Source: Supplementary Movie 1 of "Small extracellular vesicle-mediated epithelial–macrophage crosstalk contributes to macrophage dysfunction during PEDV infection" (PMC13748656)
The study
The authors ask how small extracellular vesicles released by pig intestinal epithelial cells infected with porcine epidemic diarrhea virus, and the noncoding RNAs they carry, affect macrophages. One RNA they test is the microRNA miR-190a, given to cultured macrophages as a synthetic mimic.

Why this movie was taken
It is the control of a pair. These macrophages received the negative-control RNA (miR-NC); the companion movie shows cells given miR-190a. The line is not named for this movie; it is probably 3D4/21, a porcine alveolar macrophage line. LPS (1 μg/mL) was added at the start of imaging to enhance random migration. Single panel, apparently transmitted light, taken on an LSM 980 confocal microscope. Any green signal is not explained for this movie. Stated timing is one image every 30 s for 30 min; the file holds more distinct frames than that predicts, so time per frame is uncertain. No clock or scale bar is visible in the frames supplied.

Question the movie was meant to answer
How do control macrophages move after LPS is added, and how far do individual cells travel?

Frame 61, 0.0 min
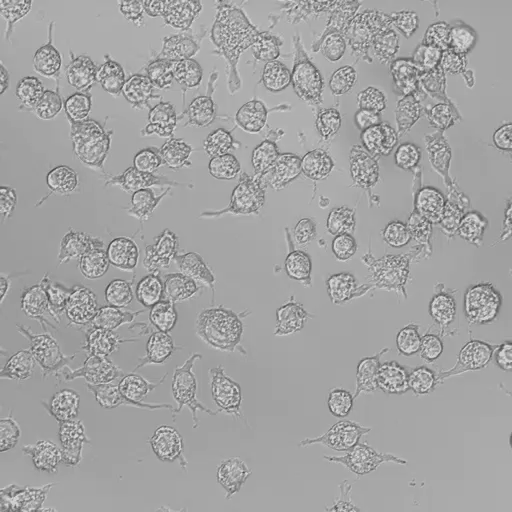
These are cultured macrophages, probably the porcine alveolar line 3D4/21, sitting on a flat substrate and loaded with a control RNA that should not silence any particular target. A macrophage crawls by polymerising actin into ruffles and lamellipodia at its front, gripping the substrate through short-lived adhesions, and using myosin to pull in its rear. In responsive macrophages LPS, just added, signals through CD14 and TLR4 to NF-κB and MAP kinases and can stimulate migration. If these are 3D4/21 cells, that step is uncertain: the line was reported to express little TLR4 or CD14, to look epithelial-like in its transcriptome, and not to induce IL1B or TNF after LPS (PMC12539023). With no imposed gradient, each cell should choose its own direction, so this movie sets the baseline travel against which miR-190a is judged.

At the start the population is mixed. Many cells are round and weakly spread, with granular cytoplasm probably full of endosomes, lysosomes and other vesicles. Others are already polarised, with a drawn-out body or one or two long, thin processes, which could be retraction tails or exploratory extensions; a still cannot tell them apart. A few lie broad and flat with spiky or ruffled margins. Many cells touch in chains and clumps, which may restrict their paths, while isolated cells have open substrate. This variety probably predates LPS, because the cells have had little time to respond.

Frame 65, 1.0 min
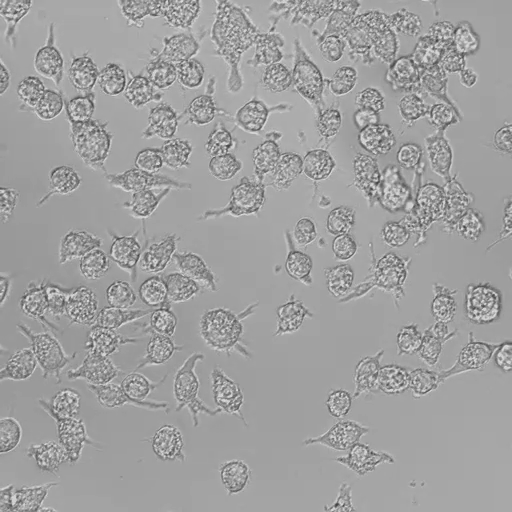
Over this first labelled minute the macrophages remodel their edges far more than they travel: most bodies stay within a fraction of a cell diameter of where they began. The broad, spiky cell below the dense cluster draws in its sheet-like margin and becomes compact, leaving slender extensions, as expected if myosin contraction and adhesion release outpace actin-driven spreading. Elsewhere a smooth, round cell becomes angular and sends out processes, and the large isolated cell lengthens two, so protrusion and retraction are proceeding in different cells without a shared direction.

One arrival is not crawling: an out-of-focus body appears abruptly beside the right-hand cluster, then stays there as a refractile, granular mass. It is probably a loosely attached or dying cell settling from the medium, and should not count as migration.

LPS may be stimulating this ruffling, but without a pre-LPS period, ordinary edge activity or disturbance from adding it could explain it equally well.

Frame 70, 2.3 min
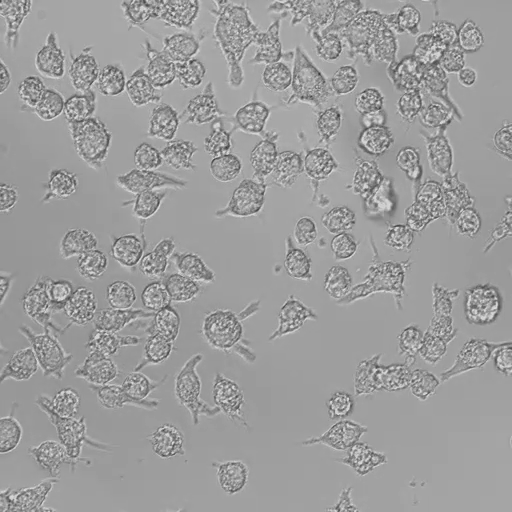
The macrophages now show both halves of the crawling cycle clearly, but in different cells, so net travel stays small. Several withdraw processes: the tailed cell on the left pulls its thin tail nearly into its body, and the large cell at the centre shortens its long trailing process, while both bodies stay close to where they were. In these cells, adhesion release and actomyosin contraction probably outpace protrusion.

Other cells spread. The cell below the right-hand cluster flattens from a rounded body into a broad, granular sheet continuous with its long process, and the pear-shaped cell near the top widens at its base. Actin-driven protrusion with new adhesions is the likely cause. The large isolated cell mainly thickens its two processes without moving.

The refractile mass beside the right-hand cluster becomes smaller, brighter and blurred. It could be a loosely held or dying cell lifting from the substrate, although a focus change could contribute. No shared direction emerges.

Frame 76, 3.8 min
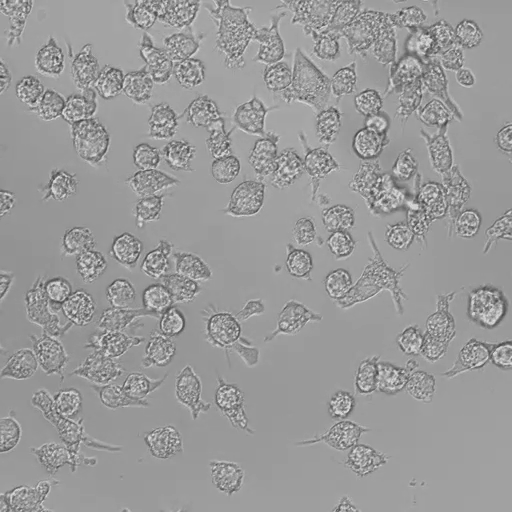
Retraction still dominates over travel: several macrophages pull in long processes while their bodies stay almost in place. The broad cell at the top withdraws its tail, the large central cell loses most of its remaining one, and an elongated lower cell draws in its curved upper process. Actomyosin contraction after adhesion release is the likely cause.

The large isolated cell remodels differently. Its two processes narrow near the body but widen into fans at their tips, and fine spikes appear around its rounded margin. The fans are probably still attached by local adhesions, perhaps pulling in opposing directions; the spikes could be filopodia or retraction fibres. Nearby, another cell lengthens away from its rounded body.

The refractile mass beside the right-hand cluster flattens and extends toward its neighbours, so my suggestion that it was lifting off now looks wrong; settling or attachment fits better, though focus may contribute. The field shows no common direction.

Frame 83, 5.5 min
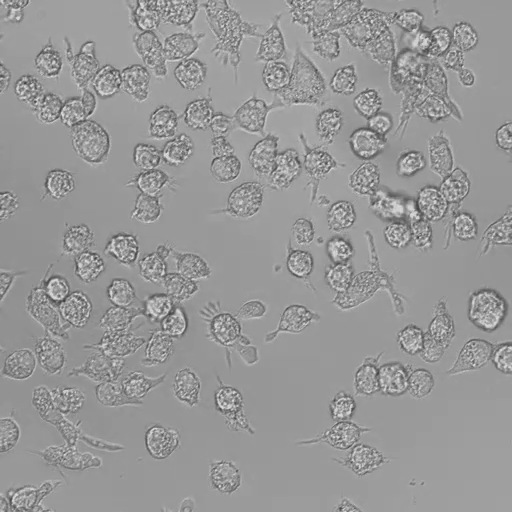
Contraction and rounding now outpace spreading, and this remodelling still produces little travel. Beside the refractile mass, a broad, ruffled macrophage becomes a compact oval within about the first two frames, roughly a minute if frames are 30 seconds apart, while its angular neighbour rounds up and brightens at its edge, suggesting a taller, less adherent cell. On the left, a spindle-shaped cell rounds but keeps fine spikes, probably retraction fibres where adhesions persist. RhoA-driven myosin contraction with adhesion loss is likely; LPS, imaging stress or ordinary cycling could each contribute.

The large isolated cell stays put while its two fans become smooth lobes and its spikes thicken into fingers. Actin-driven edge activity has probably fallen in the lobes. The upper one tapers to a thin neck that still joins it to the body.

Some displacement does occur: the lower cell of a central pair shifts away from its partner toward the cell below, brightening as it goes. On the lower left, another cell elongates. The refractile mass contracts and blurs again, so my preference for attachment was premature.

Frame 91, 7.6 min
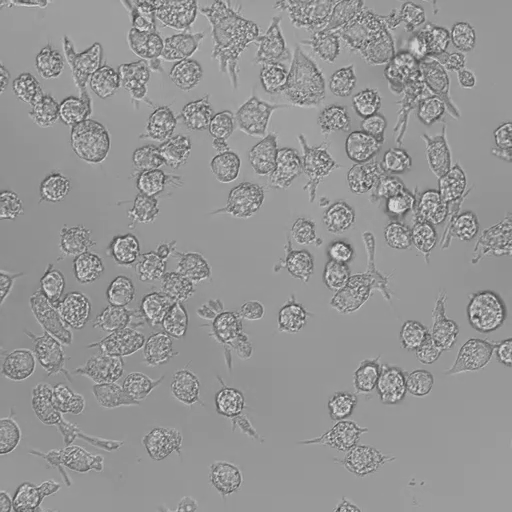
Rounding continues, but some macrophages now respread, so contraction looks reversible in at least part of the population. The bright-edged pair left of the large isolated cell, compact until late in the interval, flattens and loses its bright rim, probably as new adhesions let the cells lower and widen. Meanwhile the pear-shaped cell beside the isolated cell holds its tail until late in the interval, then pulls it in within a couple of frames and becomes round without going far.

The isolated cell's fingers swell into clubs, and its upper lobe rounds into a small disc that stays joined to the body by a narrow neck. The cell below it rounds away from its ruffled extension, leaving a thin remnant behind. Cortical tension in the bodies, with local adhesions still holding the outlying cytoplasm, would give both shapes; nothing has visibly broken off the isolated cell, which argues against early fragmentation.

The refractile mass resolves into a granular cell and a bright, compact one, so my single-body reading was probably wrong: overlapping cells likely settled or rearranged. A round neighbour above shifts by about half its diameter, so travel remains local.

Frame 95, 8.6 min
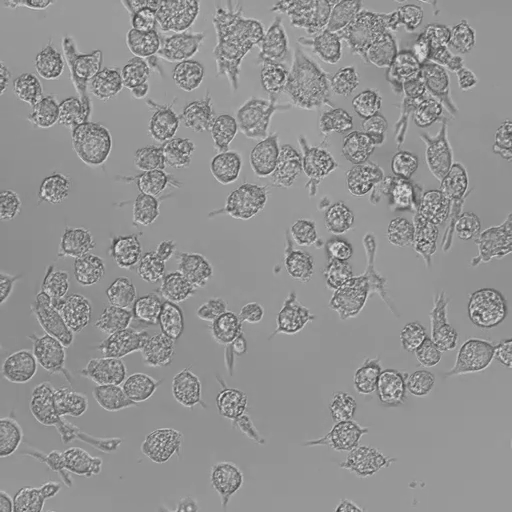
The macrophages continue to mix rounding with respreading, and cells regaining a clear axis now stand out, though they have hardly travelled. The round cell to the right of the large isolated cell becomes angular and sends processes upward and to both sides, while a rounded cell near the bottom tapers into a tail. Renewed actin protrusion or asymmetric contraction could give these shapes; neither yet shows sustained crawling.

The large isolated cell stays in place as its clubs gather progressively into one granular lobe and its lower lobe condenses into a smooth bead beside a stalk. Its upper disc still reaches the body through a narrow neck. Cortical tension in still-connected cytoplasm probably explains this better than fragmentation.

In the refractile pair, the granular partner thins as the bright cell broadens, perhaps through overlap or being drawn in; engulfment cannot be established. The round cell above shifts only a fraction of its diameter.

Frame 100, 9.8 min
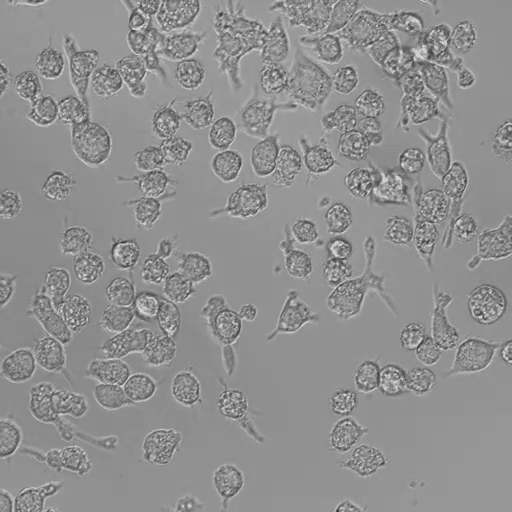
Some macrophages polarise further while others keep retracting, and even the most mobile neighbours gain little net distance. The angular cell beside the large isolated cell spreads into a triangle with a longer trailing corner, which supports renewed actin protrusion and adhesion, though its body barely advances. Near the bottom right, a cell loses its long side process by mid-interval and rounds up, probably through adhesion release and contraction.

Above the refractile pair, the round cell moves down until it overlaps the bright cell, then separates and ends near its starting point. Its path therefore exceeds its net displacement. The bright cell meanwhile broadens and ends angular, touching its left neighbour. Transient contact or tugging fits better than engulfment of the round cell, but the granular partner's fate remains unresolved.

The large isolated cell's lower bead shrinks and disappears, probably drawn into the body, while the stalk persists. Its upper disc also shrinks, still tied to the body by a short neck, as expected if cytoplasm is draining back along that link.

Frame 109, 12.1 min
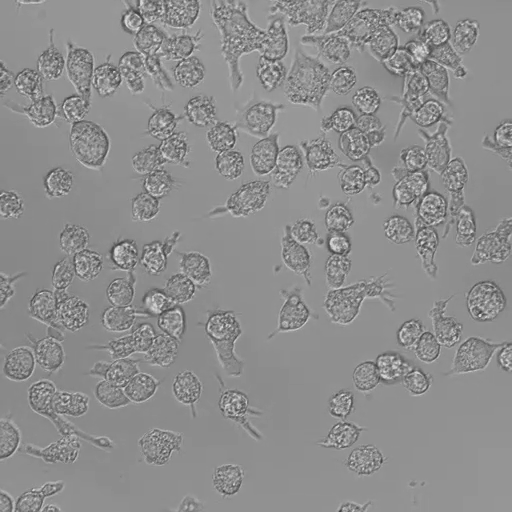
Retraction now feeds fresh protrusion in several macrophages, but most bodies still gain little distance. The branched cell right of the triangular one keeps its two long processes until about mid-interval, then loses its upright one abruptly and shows a fan of fingers on that side. Adhesion release under myosin tension would explain the fast collapse; the fingers may be new actin protrusions or retraction fibres.

The large isolated cell's disc shrinks on its neck and fades against the body, while its stalk widens into a broad extension continuous with the body. The disc's cytoplasm is most likely reabsorbed through that neck, so fragmentation and early death look improbable.

The bright refractile cell leaves its left neighbour, becomes rounder and moves somewhat more than half a cell diameter to join the cells on its right. Because that neighbour remains, bright-edged and whole, engulfment of it is ruled out. Crawling or pulling by the new contacts could have moved the bright cell.

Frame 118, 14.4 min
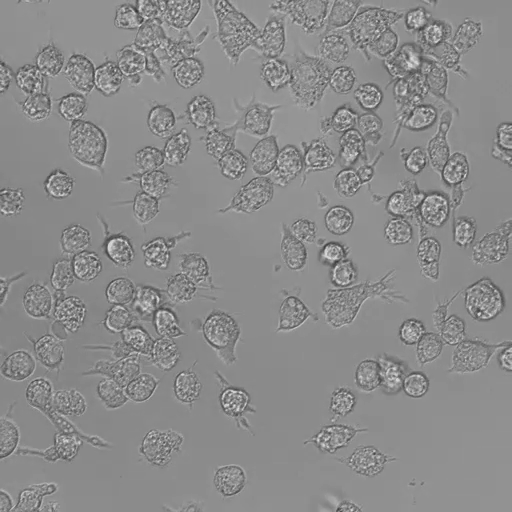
Protrusion and retraction still run in parallel, and most macrophages reshape without going far. The branched cell right of the triangular one pushes its finger-bearing side outward while its opposite edge barely moves. Because the fingers lengthen along with the sheet behind them, new actin-driven protrusion now looks likelier than retraction fibres, but the rear has not followed.

The large isolated cell does the opposite, drawing its broad extension in gradually to become a short teardrop. That supports the reading that its cytoplasm stayed connected and is being recovered by cortical contraction. Near the upper left, the pear-shaped cell also loses its tail and rounds up.

In the right-hand cluster, overlapping macrophages separate: one broad cell condenses and shifts down-left, opening a gap from the neighbour above it, while a taller cell there stretches into a long-necked spindle. Loosened contacts and contraction could explain this. On the left, a bright, rounded cell sends out a long, thin process, so rounding still looks reversible.

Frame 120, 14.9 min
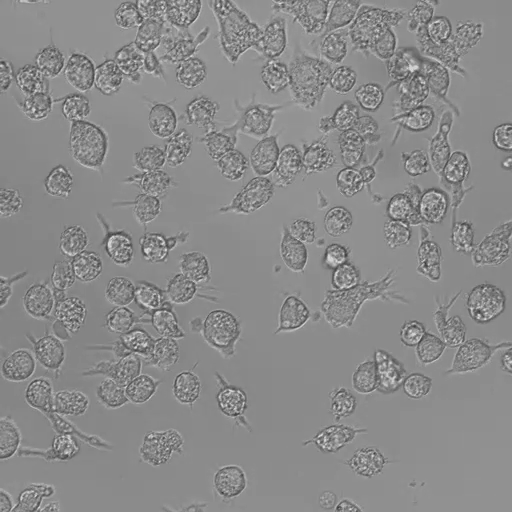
Retraction again outpaces travel, and several macrophages shed thin links to substrate or neighbours. The elongated cell below the right-hand group loses the strand that joined it to the cells above and keeps only a short stump, while the lower cell of that group closes against its partner. The triangular cell draws in its side corner late in the interval, leaving a small remnant that could still be tethered. Adhesion release under myosin tension is the likely cause. The large isolated cell also keeps shortening its tail, though a small lobe beside it stands out more clearly.

Contacts also form: near the upper left, a macrophage now meets its neighbour through a short, thin process, probably a new protrusion. In the lower right trio, the blurred middle cell becomes sharp and wedge-shaped, consistent with settling or spreading between its neighbours.

At the bottom, a blurred body resolves into a small disc, probably a fragment or a cell settling passively, which should not count as migration.

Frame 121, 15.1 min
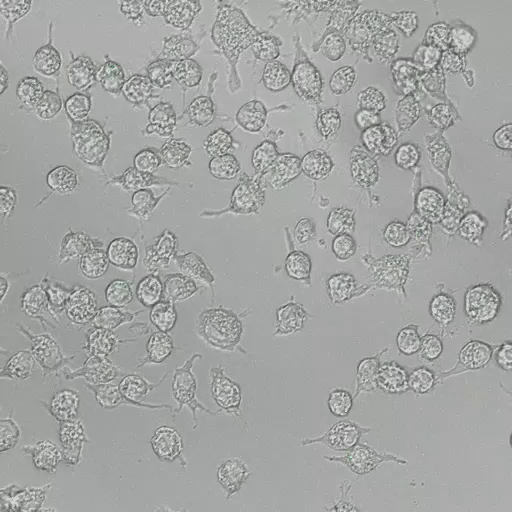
The macrophages have not crawled or repolarised here: they are back in the positions and outlines they held at 0.0 min, because the recording restarts, now with a faint fluorescence overlay. The tailed cells, the bipolar pair near the bottom, the broad, spiky cell below the right-hand cluster and the flat, spiky-edged large isolated cell all reappear as they began, and the refractile mass is absent again. No speed or change of state can be read across this join, and the specks of signal cannot be read as a reporter because no label is stated.

The join does set the end of the recording beside its beginning. Most macrophages, including the large isolated cell and the bipolar pair, lie close to where they finished, although many outlines differ. Protrusion and contraction have therefore reshaped the population much more than they have moved it.

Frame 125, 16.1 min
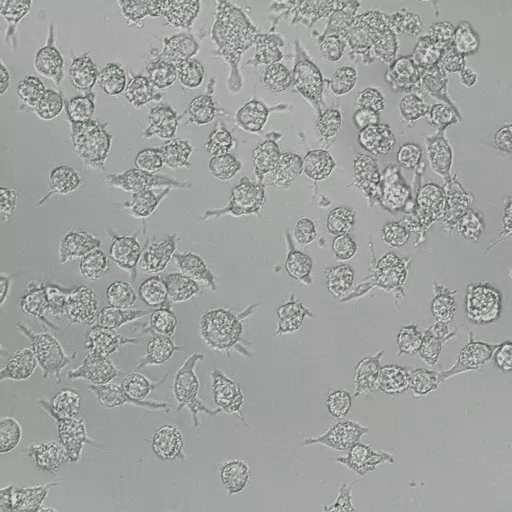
The macrophages again remodel their edges more than they travel, but this is the opening sequence replayed rather than later behaviour. The same four events recur: the broad, spiky cell draws in its sheet over successive frames and becomes compact with slender extensions, a smooth, round cell turns angular with new processes, the large isolated cell lengthens two processes, and an out-of-focus body drops beside the right-hand cluster within one frame, then sharpens into a refractile mass touching its neighbours.

The mass is a granular body that arrives from the medium, so its appearance reports settling and not migration, and the crawling cells around it keep their places as it lands.

This repeat is neither a later LPS response nor a replicate. The sequence holds 60 frames, which fits 30 minutes at 30 seconds each, so labelled times probably run at half real time and true speeds are about half those implied.

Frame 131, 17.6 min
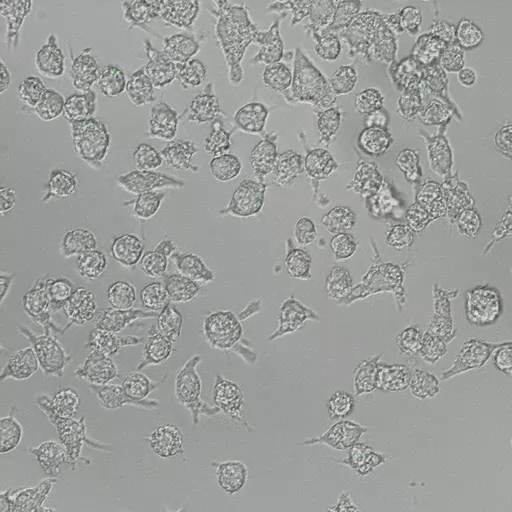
The macrophages keep converting thin processes into retracted or broadened edges with little travel, and this is still the replay: the left cell draws in its tail, the large central cell shortens its process, the cell below the right-hand cluster flattens, and the refractile mass blurs and brightens, just as in the 2.3-minute note. It adds no independent evidence about LPS.

The second viewing does resolve some mechanics. The small, round cell beside the refractile mass draws in a beaded stalk linking it to the cluster; the stalk thickens as it shortens, ending as a stump while the body barely moves. A released adhesion recoiling under cortical tension probably explains this. The pear-shaped cell broadens its tapered lower end into a wide base, mostly in the second half, so a tail can become a spreading edge, probably by renewed actin assembly. If frames are 30 seconds apart, this takes about three minutes.

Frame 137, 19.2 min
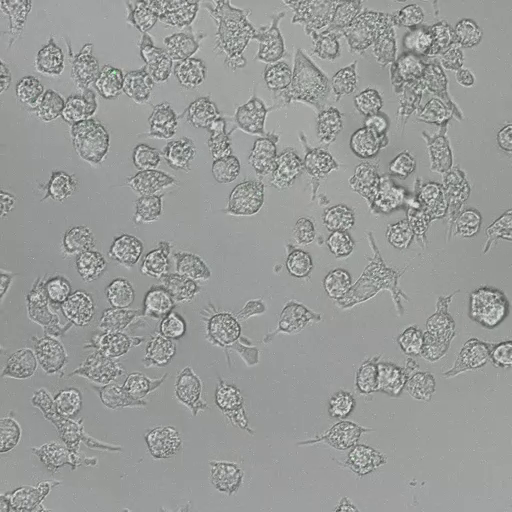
Retraction and cell rounding again exceed travel. This is still the replay of the 3.8-minute events: the top cell withdraws its tail, the large central cell loses its process, and the large isolated cell's two processes thin at their bases while their tips fan out. It adds detail, not independent evidence about LPS.

The small cell beside the refractile mass completes its recoil: the remaining stump shortens mainly in the second half, leaving a compact, angular body that has scarcely moved. Left of the isolated cell, two neighbours become rounder and bright-edged one after the other, the lower one changing from an elongated shape. Rising cortical tension with adhesion loss probably makes them taller, and this is how the pair that later respreads first rounds up.

The vacuolated macrophage near the top does the reverse, changing gradually from oval to angular as fine strands toward its neighbours stand out. It could be pulling on these contacts or extending new processes along them; its body barely shifts. If frames are 30 seconds apart, all this takes about three minutes.

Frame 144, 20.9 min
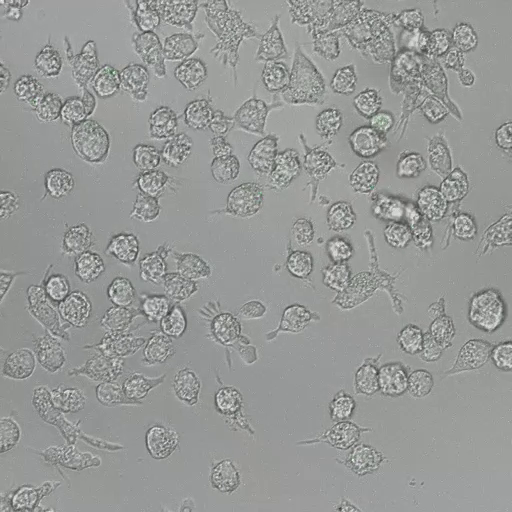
Rounding and contact loss dominate, with little travel. This is still the replay, now of the 5.5-minute events, so it adds detail, not independent evidence about LPS. Beside the refractile mass, the broad macrophage contracts quickly at first, then slowly peels away until substrate shows between them. Its angular neighbour becomes compact and bright-edged by about mid-interval, then widens again as it shifts slightly, so the steady rounding I described at 5.5 minutes is better read as brief contraction followed by partial relaxation.

To the right of the mass, spiky macrophages become smooth and rounded, and the elongated cell above them loses its thin links and becomes a short oval. Cortical actomyosin tension with adhesion release probably drives both changes.

The small bright cell wedged above the large, thick-rimmed one has no clear green signal as the interval opens, then gains a diffuse one that strengthens unevenly to about three to four times its starting level, while the average signal of the other cells stays flat. A lamp or display change would not single out one cell. Dye uptake, loss of membrane integrity, or an autofluorescent cell settling into focus are possible, but with no stated marker it cannot be interpreted as a response.

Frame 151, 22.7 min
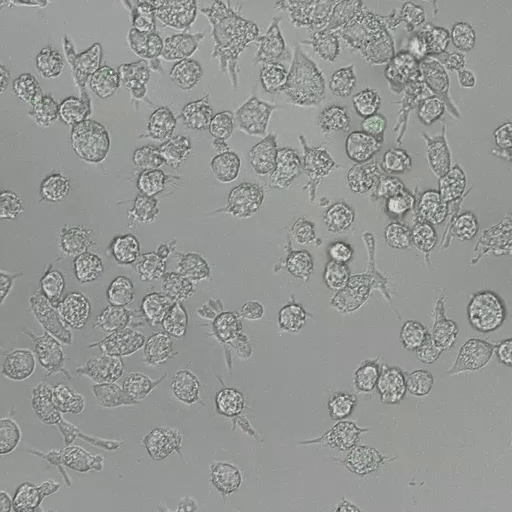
Rounding is again the main change, with some local respreading and little travel. This is still the replay, now of the 7.6-minute events, so it adds detail rather than new evidence about LPS.

The refractile pair keeps its elongated form until about mid-interval, then breaks up quickly into a granular partner and a compact, bright cell, while substrate opens between it and the cells on its right. Loss of that contact, with overlapping cells sliding or settling, is likely. Above it, the thick-rimmed macrophage pushes out an angular right side, then withdraws it and ends smooth and round: a brief protrusion that probably failed to gain stable adhesions. Its green-signal neighbour stays attached and shifts slightly with it, so that small movement may be passive.

Below, the broad, branched macrophage gathers cytoplasm into a rounded body, leaving its long upper process as a thin extension. Actomyosin tension probably retracts the sheet while adhesions hold the process, so its changing outline overstates its migration.

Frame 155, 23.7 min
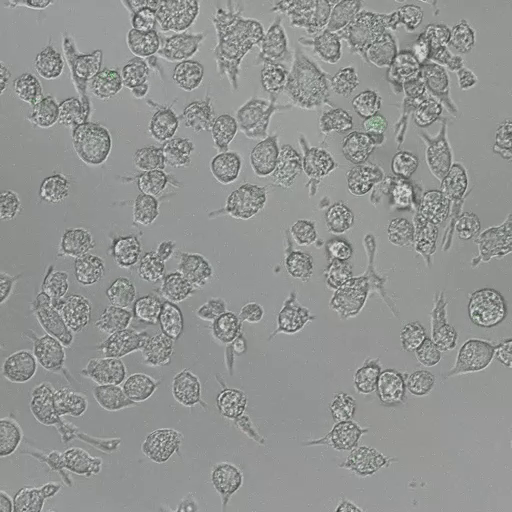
Rounding gives way to respreading and renewed polarity in several macrophages, again with little travel. This is still the replay, now of the 8.6-minute events: the angular cell sprouts processes, the bottom cell grows a tail, and the large isolated cell gathers its clubs into one lobe.

In the refractile pair, the granular partner fades steadily to a thin, frilled sheet rather than vanishing abruptly, while the bright cell broadens. Flattening of the partner, or its being a lamella of the bright cell, now seems at least as likely as engulfment.

The thick-rimmed macrophage again extends toward its right side, then narrows to leave a small lobe beneath the green-signal cell. Local adhesion probably holds the lobe while cortical tension recovers the body. The green-signal cell barely follows, weakening my suggestion of passive coupling. Below, a granular macrophage builds a smooth rightward margin, probably an actin-driven lamella, but its body scarcely advances.

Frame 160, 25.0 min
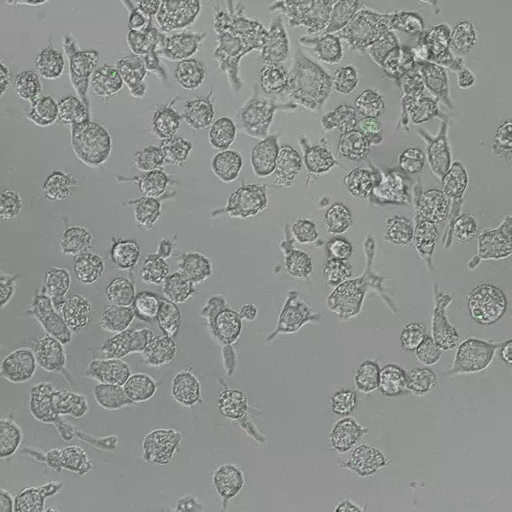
Contraction and brief contact dominate, and the macrophages still gain little distance. This is still the replay, now of the 9.8-minute events: the large isolated cell absorbs its bead over successive frames, the triangular cell spreads, and the lower-right cell loses its side process by mid-interval.

The round cell above the bright one moves down and overlaps it for most of the interval, then separates within the last frame, as the bright cell becomes angular. A weak adhesion that gives way suddenly would fit. The frilled sheet left of the bright cell is lost early, and a small lobe then stands out on the left neighbour's facing edge before the two cells touch. The sheet may have been that neighbour's lamella, so I should no longer treat it as necessarily a separate partner.

In the right-hand cluster, a long downward process persists until the final frame and then collapses to a stump. Such abrupt shortening suggests a tip adhesion released under myosin tension.

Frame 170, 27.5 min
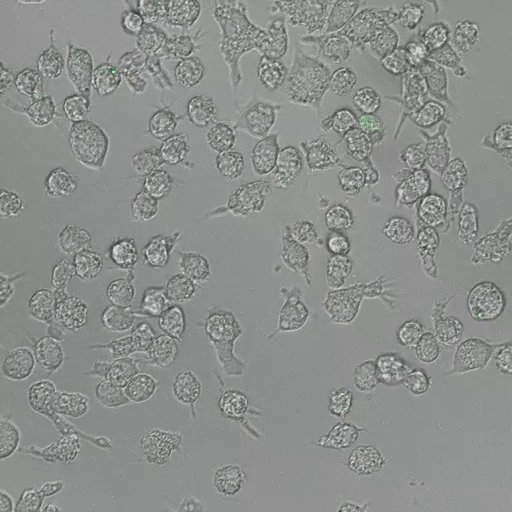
A clear crawling step now stands out against mostly local reshaping, though this is still the replay, now of the 12.1-minute events. A macrophage in the left-centre group lengthens a beaded process into open substrate, then its body shifts along it by somewhat more than half a cell diameter, mostly over the last two frames, and parts from the neighbours below. Adhesion at the front, then rear release and myosin pulling, would give this order.

The vertical cell left of the central stack grows a thin tail opposite its older process, which is then drawn into a spindle-shaped body. Two smooth, rounded neighbours above become granular and rough-edged without travelling far, probably through renewed cortical ruffling.

The large isolated cell's disc shrinks in place to a faint remnant against the body by mid-interval, while the adjoining lobe also disappears. This favours reabsorption over the disc drifting away. The branched cell's upright process persists to about mid-interval, then collapses over about two frames.

